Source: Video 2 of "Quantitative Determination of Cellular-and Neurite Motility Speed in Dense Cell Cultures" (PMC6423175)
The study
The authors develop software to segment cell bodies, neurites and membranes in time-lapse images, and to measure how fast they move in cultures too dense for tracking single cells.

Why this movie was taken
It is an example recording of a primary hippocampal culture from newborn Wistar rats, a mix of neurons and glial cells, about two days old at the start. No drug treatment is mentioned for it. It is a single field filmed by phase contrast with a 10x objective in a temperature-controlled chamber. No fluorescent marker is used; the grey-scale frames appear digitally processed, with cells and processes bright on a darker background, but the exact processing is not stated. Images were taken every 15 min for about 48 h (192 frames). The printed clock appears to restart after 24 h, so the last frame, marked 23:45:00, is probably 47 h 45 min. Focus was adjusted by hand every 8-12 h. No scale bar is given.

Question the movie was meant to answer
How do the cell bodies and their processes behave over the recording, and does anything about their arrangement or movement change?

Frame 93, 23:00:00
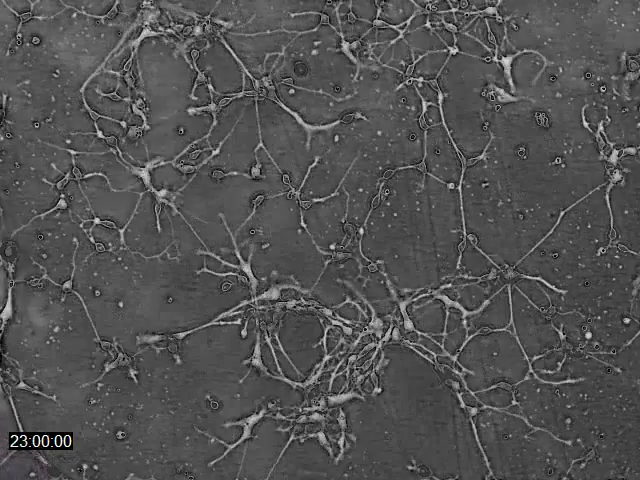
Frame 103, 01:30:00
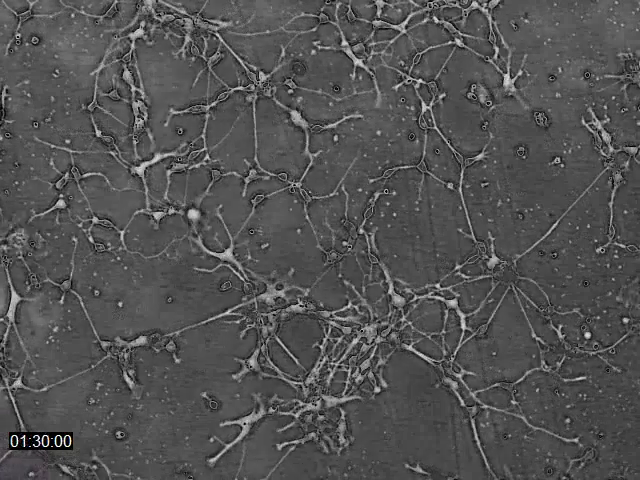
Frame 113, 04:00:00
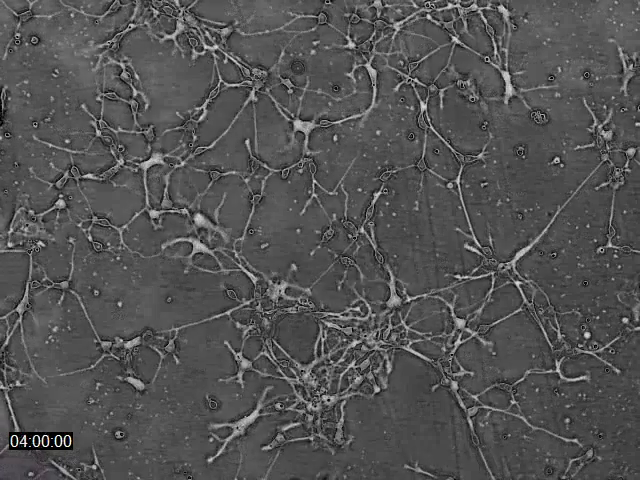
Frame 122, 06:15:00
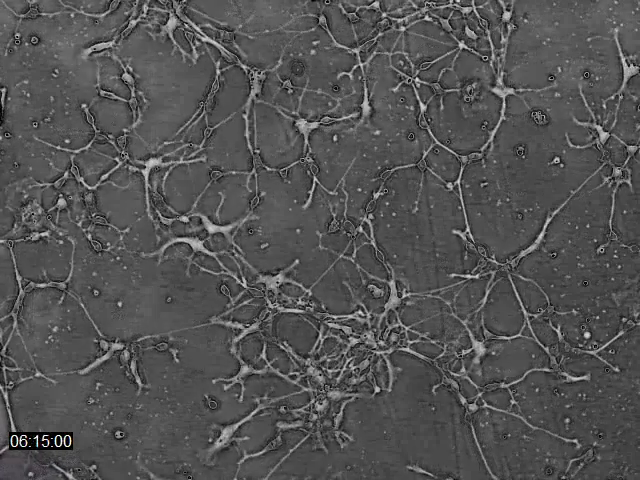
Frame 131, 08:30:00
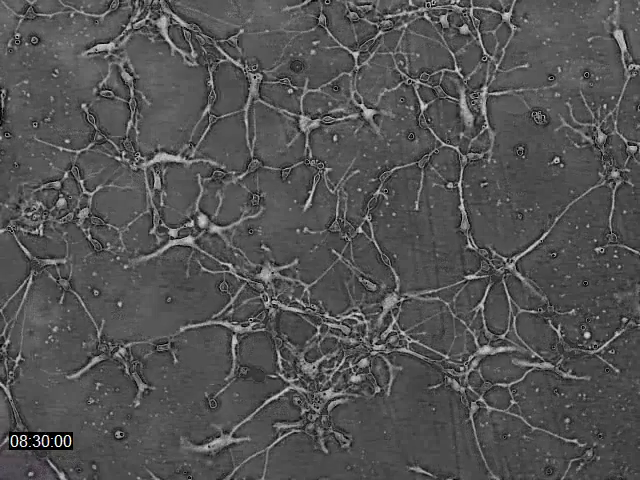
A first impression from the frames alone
One glia-like lineage may divide twice at the same node, about 14 h apart. Seen: a thick cell here rounds at 21:15 and is two bodies by 21:30; one becomes multipolar near the node by 22:00. A thick multipolar cell then occupies this node in the sampled panels until it becomes a dark disc at 11:15-11:30 on the second clock day and two bodies by 11:45. Inference: if the later divider is that daughter, the movie contains a complete cell cycle of about 14 h. Such a fast cycle would point to a cycling progenitor rather than a slowly dividing mature astrocyte, and it would give a division clock for a culture whose cell identities are otherwise unmarked. The notes report both divisions but do not link them.

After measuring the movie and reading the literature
Two divisions in neighbouring cells, not one lineage
Two cells in this rat brain culture probably divide about 14 hours apart, but tracking indicates that the second divider was a separate neighbour already present before the first division, so no 14-hour cell cycle was shown.

Tests that cannot be run come first: there is no chromatin label, no cell-type marker and nothing between the 15-min frames, so mitosis and glial identity are inferences. One tracking test did not support my reading: run backward from the second divider, a brightness tracker stalled on a process junction in 7 of 7 runs and reached neither the proposed ancestor's soma nor a daughter.

The proposal was that a cell divides, a daughter stays at the node, and that daughter divides 14 h later. Both of the two events look like divisions. A thick cell near (440,303) loses contrast at frame 86 and is two bodies at 87; a multipolar cell near (388,306) is a dark disc at 142-143 and two bodies at 144. Drift, repeated frames and frame-wide brightness do not explain them. The authors' halo removal and inversion could make a rounded cell dark.

The link between them is not supported. The events are about 59 px apart, and a third cell already sits separately at (418,324) before the first division. In every frame it stays visible, thinning into a column at frames 88-92, moving to about (402,306) by frame 98, and then standing where the second division occurs. Forward tracks from it end on the second divider in 3 of 3 settings, and tracks from the lower daughter end far to the right, at (484,350), in 3 of 3. Considering both daughters and the neighbour together over frames 87-98, the assignment that sends the neighbour to the second division ranks first of six in 8 of 8 settings, though its end points were picked by eye.

The upper daughter is the weak place. Its bright segment slides to the right-hand hub, but frame 93 is unresolved, and tracked alone it jumped to the second divider in 3 of 3 runs, through background-level pixels. The lower daughter's swapped path also has a brighter weakest point than the neighbour's path. I therefore put the separate-cell reading at 0.92, not higher.

So no daughter is shown to divide again and no 14 h clock follows. The other videos give no independent test. The passages and seven figures opened report no division or lineage. Repeated division of cultured glial precursors is known, at 22-28 h for OPCs, and 12-14 h or 24.7 h is quoted for dentate progenitors, so even a true link would be ordinary.

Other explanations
1) Same lineage with a complete 14 h cycle: needs a daughter to replace the neighbour between frames 87 and 98. For: the lone upper-daughter track (3 of 3) and the brighter weakest point of the lower-daughter swap. Against: that upper path runs through background-level pixels, the bright segment moves the other way, and any assignment sending a daughter to event 2 loses in 8 of 8 settings. About 0.05.
2) Dark discs are processing or focus artefacts: the processing inverts and levels halos (Figure 1G-I). Against: local to one cell, stable frame brightness, followed by two bodies. About 0.1 per event.
3) Two overlapping cells separating: a single mass is seen before each event. About 0.05.
4) The two dividers are relatives from before the movie: untestable, and it gives no cycle time.

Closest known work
Nearest: PMC1481529 (opened), time-lapse lineages of cultured O-2A/OPC clones, mean cycle 22.13 h without and 27.86 h with thyroid hormone. Same: time-lapse of dividing glial precursors. Differs: identified cells and true lineages.
PMC3179506 (opened): GFAP-reporter progenitors dividing in early postnatal hippocampal slices; quotes dentate progenitor cycles of 12-14 h or 24.7 h. Differs: slices, markers, daughter fate.
PMC6078350 (opened): lineage trees and cycle lengths of embryonic spinal cord progenitors. Differs in tissue and growth factors.
Left as new: nothing; two unmarked, unlinked divisions.

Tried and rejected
Tracking single cells by brightness alone: the upper daughter jumped onto brighter cells and the backward event-2 track stalled on a process junction, so I added a joint assignment and a short backward track. The SD dip as a stand-alone mitosis detector: rejected, because the hub at 102-103 and the node at 179-182 also dip without an equally clean split. Video 4 as a replicate: apparently the same field. Not run: a whole-field division census. Cannot be run: chromatin label, cell markers, frames between the 15-min samples.

